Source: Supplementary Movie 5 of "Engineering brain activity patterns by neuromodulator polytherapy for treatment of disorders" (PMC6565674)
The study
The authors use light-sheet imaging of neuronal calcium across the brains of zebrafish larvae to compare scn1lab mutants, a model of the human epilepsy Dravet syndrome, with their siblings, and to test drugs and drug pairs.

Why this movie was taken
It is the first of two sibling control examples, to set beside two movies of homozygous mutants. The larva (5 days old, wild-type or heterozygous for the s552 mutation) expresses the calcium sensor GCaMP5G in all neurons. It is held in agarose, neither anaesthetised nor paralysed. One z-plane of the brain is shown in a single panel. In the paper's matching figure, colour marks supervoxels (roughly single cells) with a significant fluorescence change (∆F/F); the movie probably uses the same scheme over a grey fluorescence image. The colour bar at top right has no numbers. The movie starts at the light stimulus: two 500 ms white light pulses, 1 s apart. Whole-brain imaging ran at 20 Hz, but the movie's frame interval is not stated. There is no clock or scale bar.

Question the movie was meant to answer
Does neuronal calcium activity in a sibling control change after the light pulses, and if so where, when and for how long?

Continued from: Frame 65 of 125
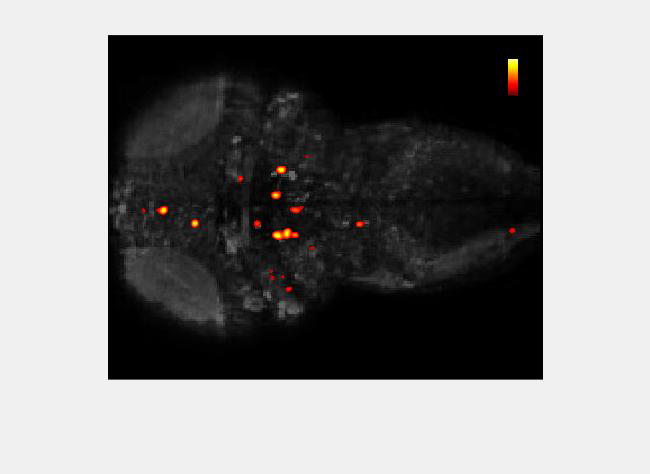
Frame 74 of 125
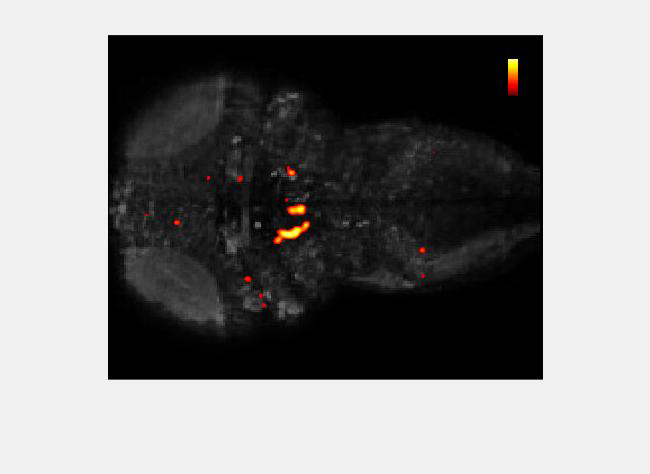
The midbrain assembly hands its strongest firing across the midline and back again, so the balance I described last time was only a passing phase. The off-midline band first breaks into weak foci while the inner focus on the opposite side enlarges. That focus then fades stepwise to a trace as the band rebuilds, over several frames, into a continuous saturated crescent. Reciprocal commissural inhibition could produce this exchange, but so could separate inputs or a slight sideways drift, and one cycle cannot settle it. The midline core follows neither side: it strengthens early, before the band recovers, then stays high, probably because its firing brings calcium in as fast as pumps clear it.

The focus near the hindbrain midline holds, brightens, then dims over a few frames to nothing, as GCaMP5G would after a finite bout. Hindbrain margin foci come and go without a sustained pattern, again compatible with small movements. The forebrain stays sparse, and neither tectum fires broadly.

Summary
In a larval zebrafish brain, visual excitation normally passes from retina to the opposite tectum and on to hindbrain motor circuits, while inhibition keeps it brief and local. GCaMP5G reports the calcium that enters firing neurons. The frame interval is unknown, so times are frame numbers. Frames 75–125 replay frames 24–74 with slightly different colouring, so the first 74 frames hold everything the movie shows, and the repeat is not a second response. The grey anatomy is a still image, so movement can only be inferred from where signals appear.

Activity began sparse (frames 1–2). Abrupt one-sided eye–forebrain bursts appeared from one eye at frame 3 and from the opposite eye at frame 40; the first became bilateral forebrain activity at frame 6, gone by frame 7. A midbrain assembly near the midline built up to frame 10, dipped by 18, strengthened by 22 and weakened by 32, then persisted with members shifting across the midline to frame 74; its core never went fully silent after frame 7. Small forebrain foci near the midline lasted to about frame 21 and returned at 34–39. Outer hindbrain margins flared briefly (frames 7, 32, 63), probably with movement. Inner, mirror-image hindbrain bands lit weakly around 22–23 and at 41, then more strongly at 44–47 and 57–58. Neither tectum fired broadly: active sites never covered more than about 6% of the lateral midbrain on either side. Activity peaked at about 4% of the imaged area (frame 3). It stayed confined in this larva, though inhibition itself was not measured.

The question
The movie answers partly. Calcium signals do change after stimulus onset: in the eye–forebrain region (frames 3–6), the midbrain near the midline (rising to frame 10, waxing and waning to 74) and the hindbrain (briefly at 7, for four frames at 44–47). Assigning these changes to light is not possible here. There is no pre-flash baseline or pulse marker, the midbrain was already active at frame 1, and a similar burst arose from the other eye at frame 40. The unparalysed larva could have moved its eyes or body. A light response in the forebrain is plausible, since light flashes activate the dorsal telencephalon as well as tectal neuropil in other larvae (PMC4548223).

The companion movies sharpen the doubt. In the second sibling and both mutants, activity stays sparse until about frame 14, then jumps to about 10% of the imaged area in the sibling and 9% and 18% in the mutants. This larva shows no such jump at that point (at most 1.3% in frames 14–18). If the movies share timing, its frame 3 burst is early for the same response. Siblings also differ from each other, so confined activity here cannot stand for all controls.

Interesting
First, the midbrain assembly waxes and wanes at nearly the same sites (frames 10, 22, 74), and its strongest side alternates. This could reflect a recurrent circuit with commissural coupling. I am moderately confident of recurrence but not of coupling; slow drift or dim baseline tissue could contribute. Longer recordings with a calcium-insensitive red reference, then unilateral ablation or optogenetic silencing, would test it.

Second, the oblique hindbrain bands return as mirror images to the same sites (22–23, 41, 44–47, 57–58). Bands in a similar place stay lit for many frames after the large response in the other sibling, which supports neurons, perhaps premotor ones active in swimming attempts. Confidence is moderate, because here they vanish abruptly. Tail-nerve recording in a paralysed larva would separate firing from movement.

Third, hindbrain activity follows the two large eye-side bursts within a few frames, but at different sites: the outer margins at frame 7, the inner bands at frame 41. A smaller eye patch at frame 48 is followed by neither. Eye and tail movements are coordinated in larvae partly held in agarose (PMC5608914), so a saccade paired with a swimming attempt could explain this, as could chance or motion artefact. Confidence is low; eye and tail tracking during imaging, with and without flashes, would decide.

